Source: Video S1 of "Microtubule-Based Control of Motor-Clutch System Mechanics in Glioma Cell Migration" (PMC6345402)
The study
The authors treat cultured U251 human glioblastoma cells with drugs that bind microtubules, and combine imaging, force measurements and computer models to ask what microtubules do in cell shape, traction and migration. Paclitaxel (PTX) belongs to the class that promotes microtubule assembly, vinblastine (VBL) to the class that promotes disassembly.

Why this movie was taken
It belongs to the measurements of spread area, aspect ratio and motility of single cells on collagen I-coated polyacrylamide gels. Phase contrast, 10x lens, no fluorescent marker. Five panels, labelled in the frames: top, DMSO (vehicle control), 1 nM PTX, 100 nM PTX; bottom, 3 nM VBL, 30 nM VBL. Imaging began at least 1 h after drug or DMSO was added, so 0 min is not the moment of addition. One image every 15 min; the printed clock runs from 0 to 480 min. Gel stiffness is not printed; the matching still images are from 98 kPa gels, with a 50 µm bar, but neither value is confirmed for this movie.

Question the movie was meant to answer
How do the shape, protrusions and movement of the cells compare between vehicle and each drug and dose over 8 h?

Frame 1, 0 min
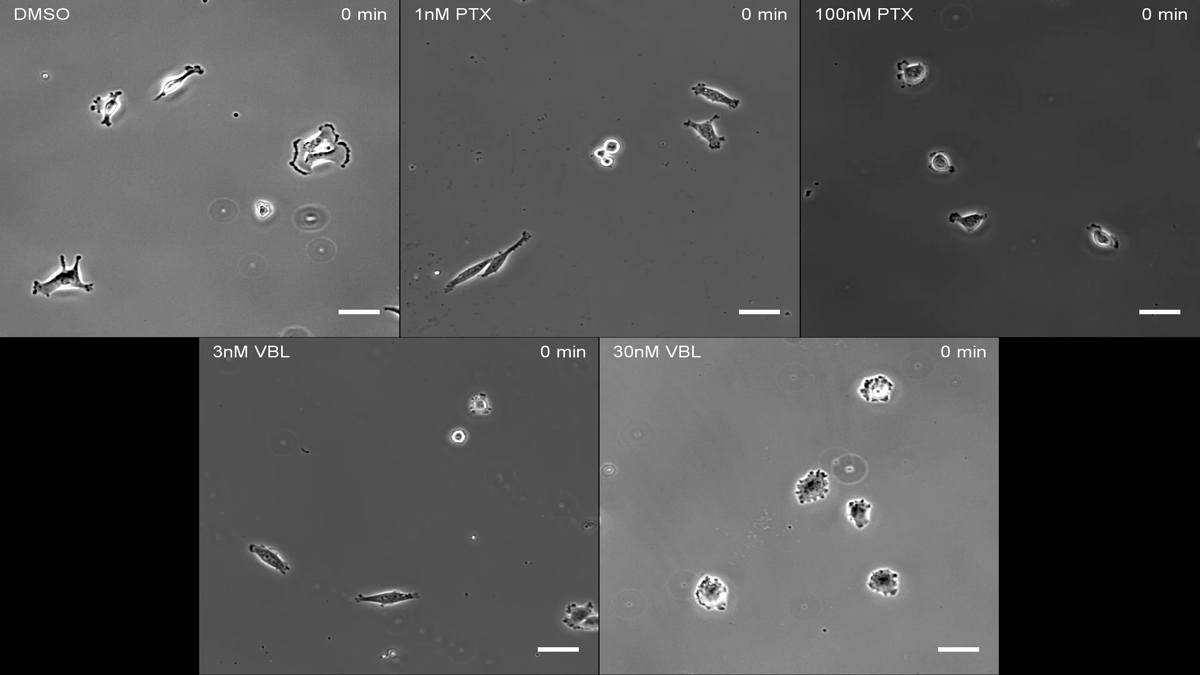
These U251 glioblastoma cells crawl by gripping collagen I through integrins. Actin polymerization pushes the edge outward, while myosin pulls actin rearward against those adhesions, loading force into the gel. Microtubules are not the main pushing engine; in other migrating cells their dynamic ends help deliver cargo and regulate Rho-family signalling, so that a few protrusions win and the cell gains an axis. The experiment perturbs that polarity system from opposite sides, with paclitaxel favouring assembly and vinblastine disassembly. In other cells, low doses of either drug suppress microtubule dynamics and migration below the doses that block division (PMC4506362).

The drugs have already acted for at least an hour, so this is not an untreated baseline. The vehicle cells vary: one is a spindle, one extends several arms, one spreads behind broad, scalloped edges, and one is rounded. At 1 nM PTX and 3 nM VBL, several cells keep a long axis with protrusions at the ends, beside some rounded cells. The largest of three clustered round cells at 1 nM PTX has a dark bar across its centre, probably a metaphase plate, so this cell seems able to align chromosomes. At 100 nM PTX the cells are small and compact, most with a protrusion biased to one side. At 30 nM VBL short protrusions ring nearly the whole perimeter, suggesting that edge activity persists but is no longer confined to a few sites. With only a handful of cells per panel, and no motion yet, these differences are provisional.

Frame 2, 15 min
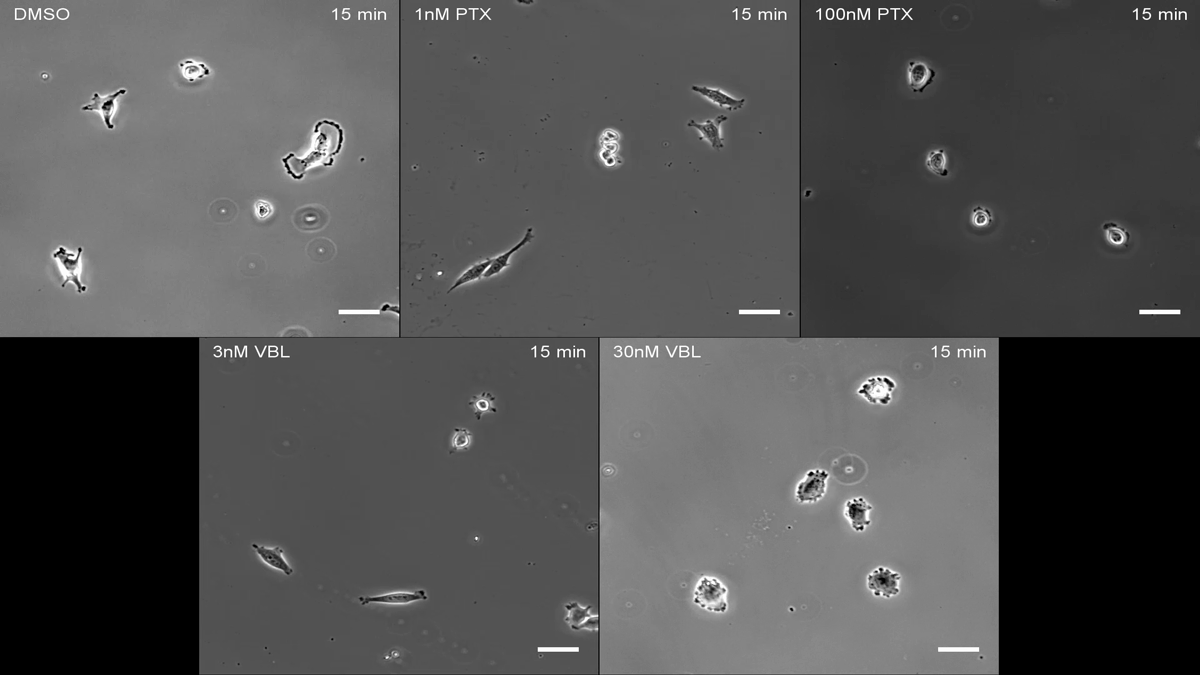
The vehicle cells rework their adhesions and protrusions within one 15 min interval, so the axis seen at 0 min is not a fixed state. The spindle has lost its trailing process and is now compact, displaced toward its former broad end; probably rear adhesions failed under myosin tension and the cell recoiled forward. The scalloped cell has gone from three lobes to two opposed ones, the larger enlarging, and the many-armed cell has withdrawn its lateral arms and turned its axis.

At 1 nM PTX the large round cell with the central bar has apparently divided: the bar is gone and the three clustered bodies have become four, so at this dose the spindle in this cell could still separate chromosomes and position a furrow. The other two, smaller and paired, may be daughters of an earlier division.

At 100 nM PTX cells still protrude and shift, but the active edge moves: one has rounded up away from its single protrusion, and the uppermost now has its edge on another side. At 30 nM VBL the rim projections rearrange while cell bodies barely move, consistent with competing pulls that cancel. The low-dose spindles keep their axes. Both rounded 3 nM VBL cells now extend short projections, probably early spreading, either after division or after late attachment.

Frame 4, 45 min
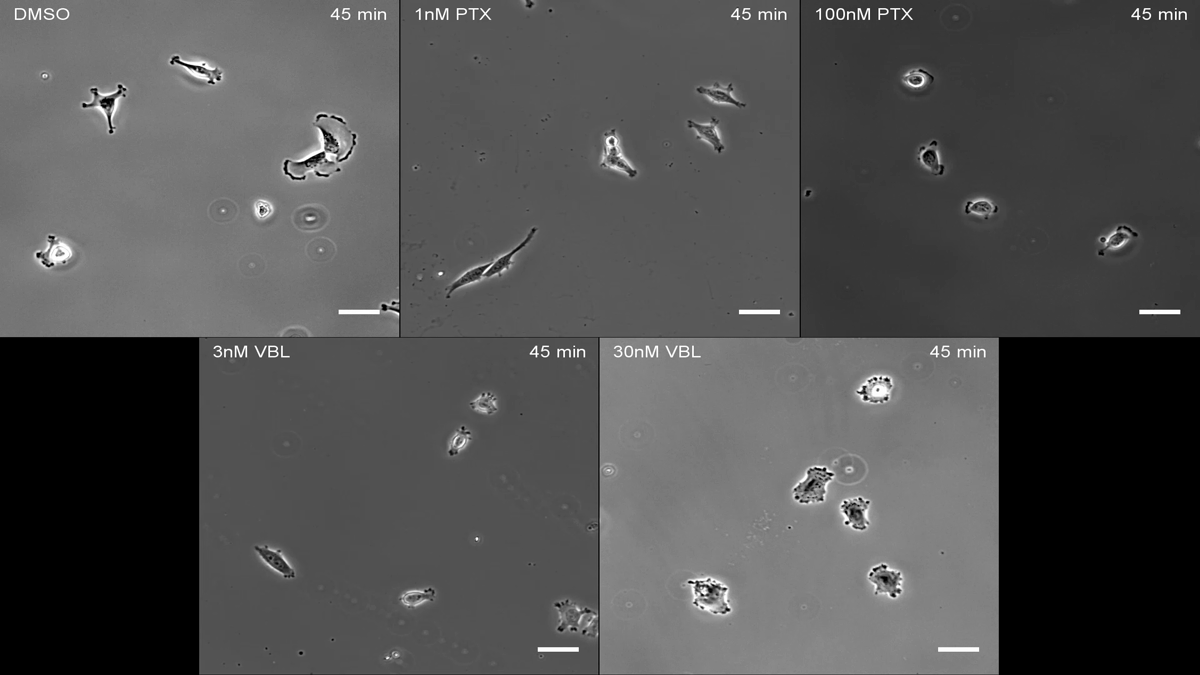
The vehicle cells go through cycles of extension, rear release and re-extension. The cell that recoiled earlier has rebuilt a spindle with an active tip at each end. The many-armed cell favoured one broad front by 30 min, then withdrew its opposing arms and rounded up beside that front, probably as myosin tension overcame the weaker adhesions. In the scalloped cell the smaller lobe collapsed and respread within two intervals, so protrusion is quickly renewable.

At 3 nM VBL a spindle held its length to 30 min, then lost its trailing half by 45 min while its leading end edged forward: polarized rear release still works at this dose. The two rounded cells there have flattened, supporting early spreading, and one has gained an axis. At 1 nM PTX the cluster is clearly four bodies in a chain at 30 min, which supports the division inferred earlier; by 45 min it is respreading, with active tips at the outer ends and the uppermost cell still rounded.

At 100 nM PTX the cells remain small and keep relocating their edges, though two now protrude from opposite sides. At 30 nM VBL projections regroup around the rim without clear net movement, still consistent with balanced pulls.

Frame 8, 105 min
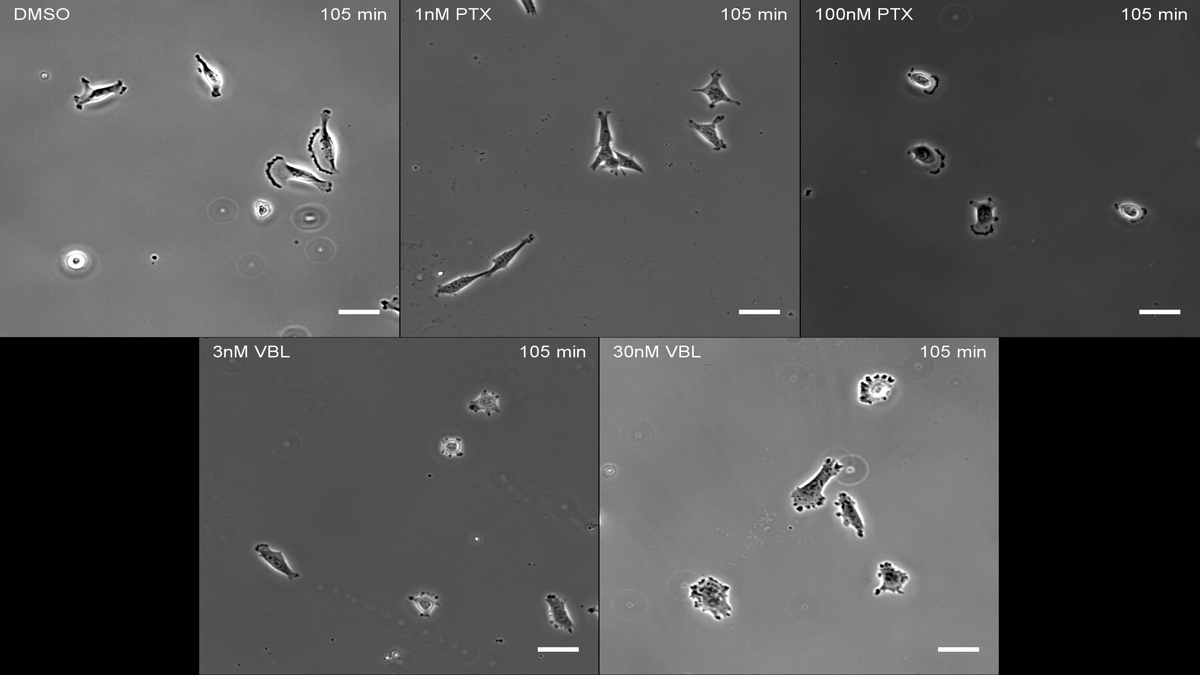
The vehicle cells keep breaking and rebuilding their axes. The "scalloped cell" of earlier notes now looks like two cells: each lobe had its own body, their link narrowed at 60 min, and by 75 min they had parted, each carrying a broad, curved front. They could be late daughters or touching neighbours. The cell that had rounded beside its front respread into a spindle by 75 min, then retracted completely within 30 min, leaving a thin fibre on the way. Mitotic rounding or adhesion failure would both fit; only division or respreading will tell.

At 1 nM PTX the long spindle is two cells: they lay side by side, overlapping, until 45 min, then slid apart along their shared axis until only thin tips joined them at 105 min, and both upper cells gained arms. At 3 nM VBL one spindle barely moved, while two cells exchanged an axis for short projections around the rim, so polarity is unstable there too. The 100 nM PTX cells stay small, moving their edges around.

At 30 nM VBL two neighbours elongated with little body displacement, weakening the balanced-pull idea: asymmetry can still form, but has not produced clear travel. The lower-left outline there shows two dark centres by 60 to 75 min, so it may be two overlapping cells.

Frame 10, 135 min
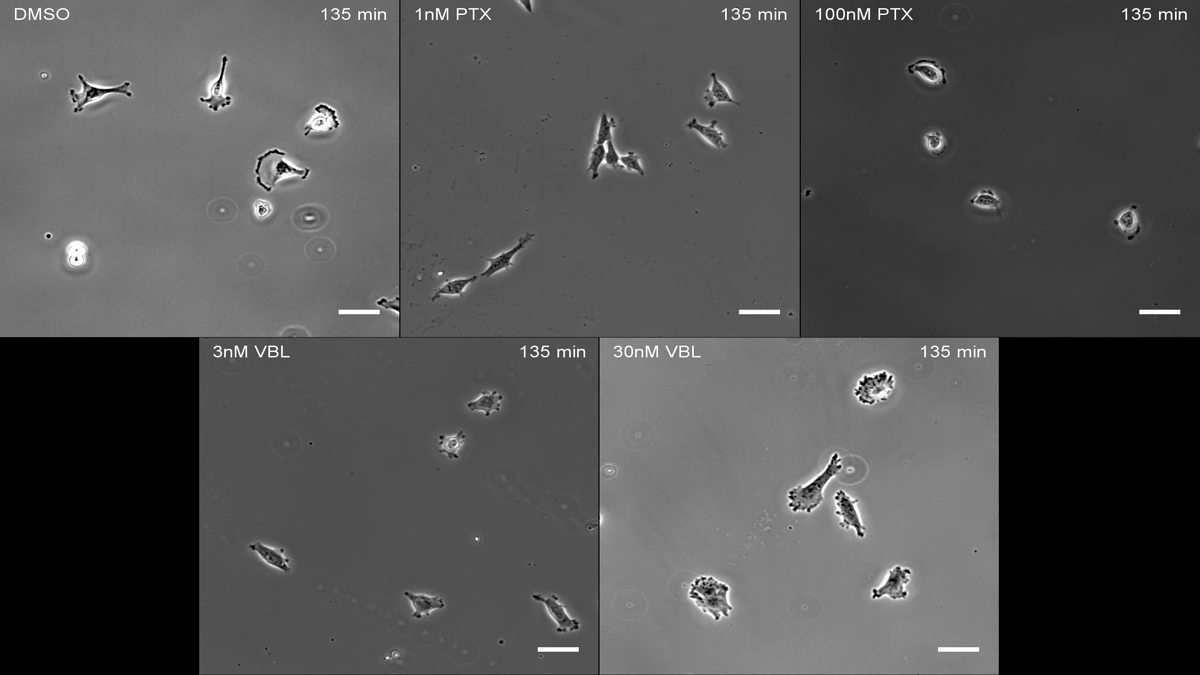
The vehicle cell that had pulled in completely was in mitosis: still one sphere at 120 min, it is two bright, touching bodies by 135 min, so cytokinesis is under way. That settles the earlier ambiguity in favour of mitotic rounding over adhesion failure; the spindle in this untreated cell evidently worked.

The two neighbours that had parted now turn away from each other. The lower one released its tail by 120 min and its body followed its broad front, a clear protrusion-then-rear-release step. The upper one lost its fan and rounded, its active edge now on the side away from its neighbour; contact repulsion is possible, but spontaneous repolarization would look the same.

At 100 nM PTX one cell lost its front entirely while the uppermost built a wider crescent, so fronts form but do not last. At 3 nM VBL two cells swapped ringed projections for an axis or a triangle. At 30 nM VBL one cell has also become asymmetric, but bodies still scarcely travel.

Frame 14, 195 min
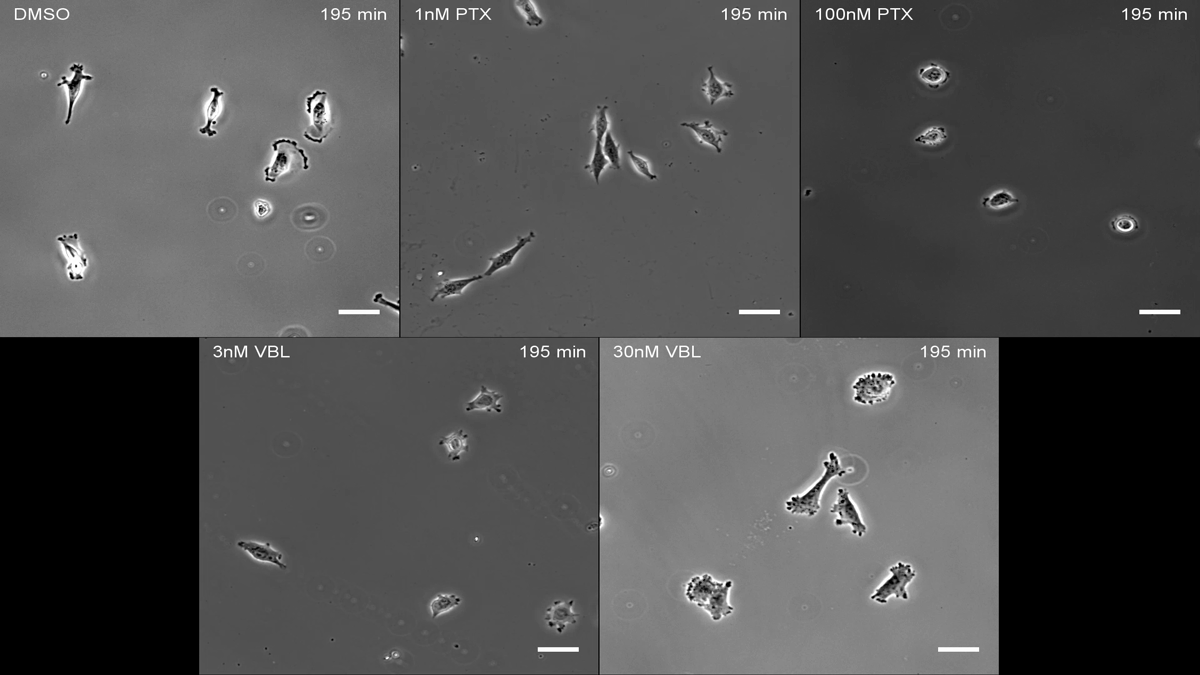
The vehicle cells show how fast polarity can be rebuilt when the cytoskeleton is intact. The new daughters respread within an hour of cytokinesis, with active edges at opposite ends of the still-touching pair. The lower of the two parted neighbours lost its broad front by 165 min, then built another on the opposite side, toward its neighbour; this argues against lasting contact repulsion. Another cell released its tail and turned its axis sharply between 165 and 180 min, and the middle spindle stretched behind a long, thin tail to 180 min before recoiling toward its other end by 195 min. Both fit myosin-driven recoil followed by new actin protrusion.

At 1 nM PTX one clustered cell rounded up, then emerged separately as a spindle. The end-to-end pair there barely moved, but its tips touched at 150 min and were clearly apart at 165 min, so that contact is not permanent. At 100 nM PTX fronts still form and vanish; one cell pulled into a bright sphere by 180 min, either adhesion loss or mitotic entry. At 3 nM VBL a spindle reverted to ringed projections. At 30 nM VBL elongated cells kept their axes without clear travel, so here shape asymmetry is not enough for migration; probably both ends stay anchored.

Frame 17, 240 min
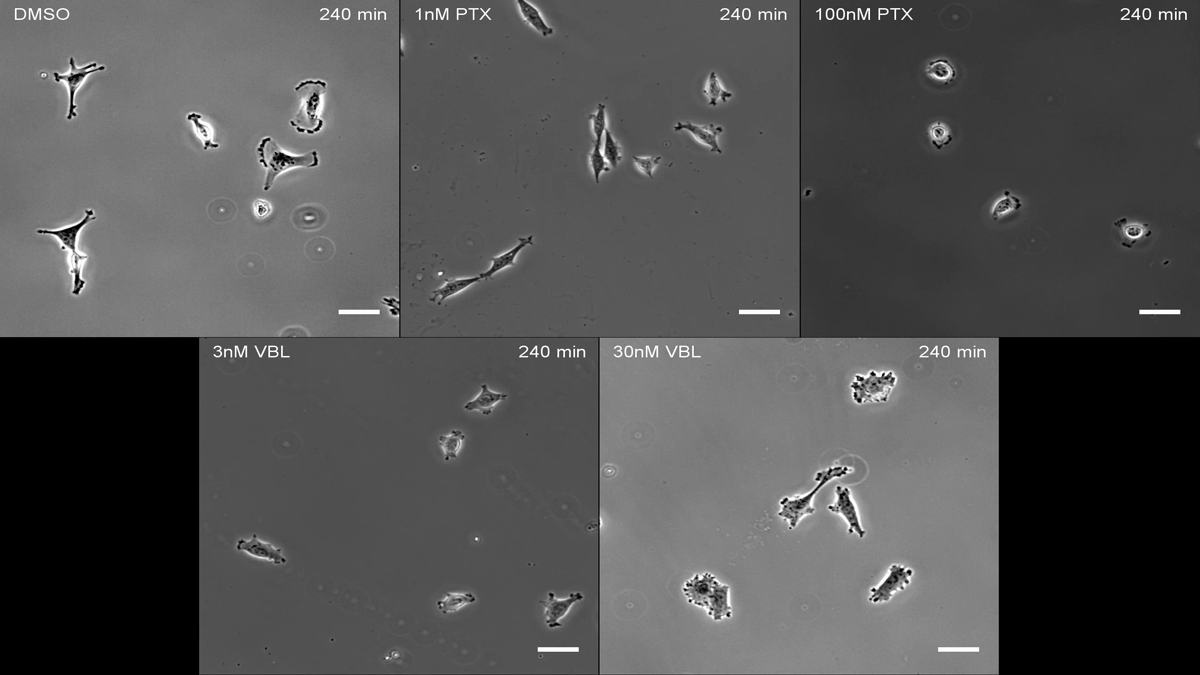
The vehicle cells complete a textbook mesenchymal step. The middle spindle gathered its protrusion at one end, fanned out there by 225 min while its rear drew into a long tail, then released that tail by 240 min and recoiled into a compact body displaced toward the front. Slow extension followed by abrupt release fits myosin tension building until the rear adhesions fail. The larger parted neighbour's single broad front split into a fan and a separate arm, so one leading edge can become competing ones. The daughters now differ: one spread into a triangle, while its sister stays narrow and attached to it.

At 100 nM PTX the cell still rounded at 195 min re-extended opposed projections without dividing, favouring temporary adhesion loss over mitosis there.

At 30 nM VBL the longest cell's midsection thinned to a neck between two persistent protrusive ends. This supports anchorage at both ends: the cell stretches because neither end releases. At both low doses most bodies stay near where they were while their edges change, but one lower 3 nM VBL cell moves about half a scale-bar length within roughly an hour, similar to the vehicle spindle's step, so this dose does not abolish travel.

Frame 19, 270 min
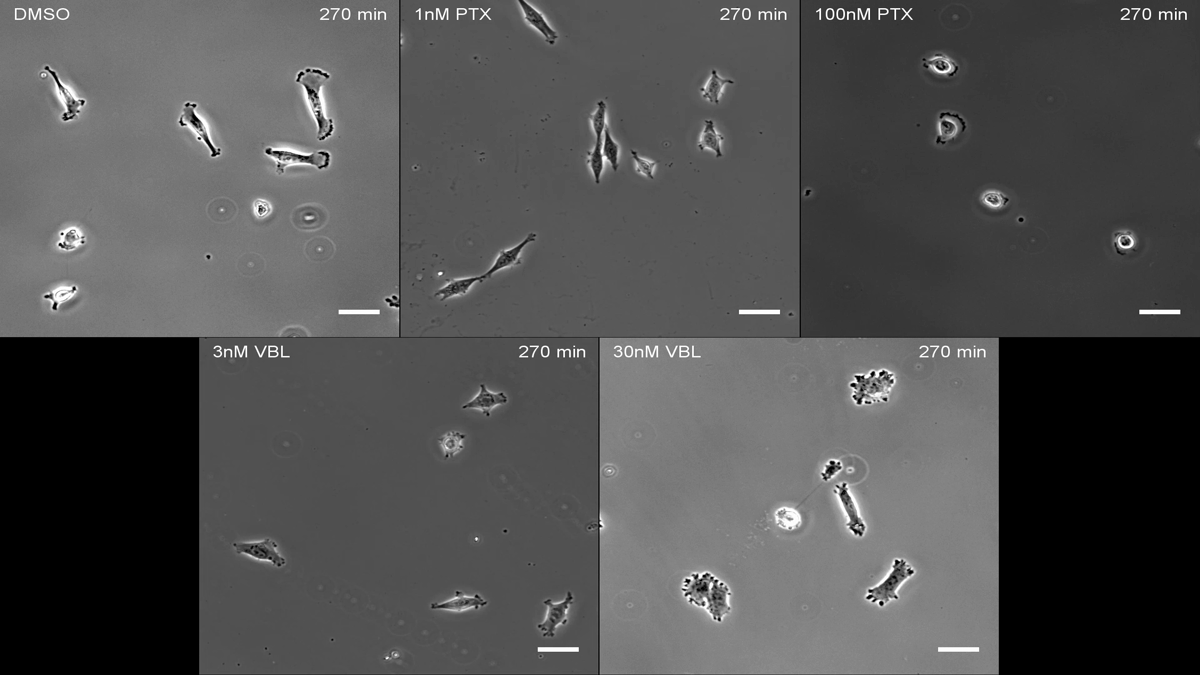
The longest 30 nM VBL cell shows what happens when contractile tension builds and neither end lets go: the neck itself fails. By 255 min its body had recoiled from one protrusive end, leaving a small, ruffled piece on a thin thread, and by 270 min the body was a bright sphere. The abandoned piece keeps its rim projections, so anchorage there was strong and edge activity continues locally. It is probably a fragment without a nucleus, though this cannot be confirmed; the sphere may be recoil or mitotic entry.

The vehicle daughters separated by 255 min as the narrow one rounded, trailing a fine thread (a retraction fibre or bridge remnant). By 270 min its sister had collapsed too, while it was already re-extending. The recoiled cell rebuilt a spindle, and the larger parted neighbour lost its fan, leaving its arm's tip as the dominant front.

At 100 nM PTX one cell built a crescent while two rounded. At 3 nM VBL one cell elongated as another became ringed; the 1 nM PTX pair stayed tethered.

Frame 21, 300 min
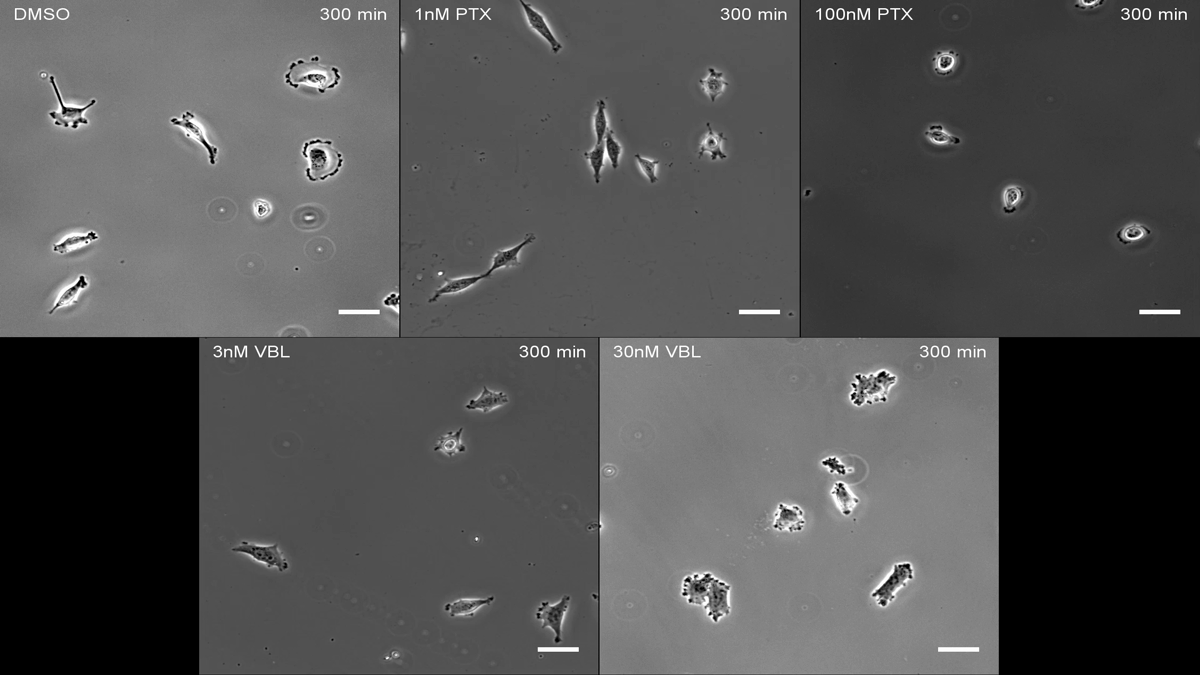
The two parted vehicle neighbours turn rear release into broad protrusion. In the upper one, the far end let go and the body recoiled into its remaining fan by 285 min. The lower one built a crescent around its body while dragging a tail, then lost the tail by 300 min. Both now have scalloped edges around most of the perimeter, so a wide rim also occurs in untreated cells. Retraction-induced spreading is known in fibroblasts: release probably frees tension, membrane and actin for new protrusion. The upper-left cell keeps a long tail behind its fan, so that rear still holds. Both daughters are spindles again.

At 30 nM VBL the sphere has respread with ringed projections and not divided, favouring recoil over mitosis; the abandoned piece remains. The elongated cell beside it tapered, then withdrew one end, so my "both ends stay anchored" was too absolute.

At 100 nM PTX rounded cells re-extend and shift modestly. Both upper-right 1 nM PTX cells became ringed.

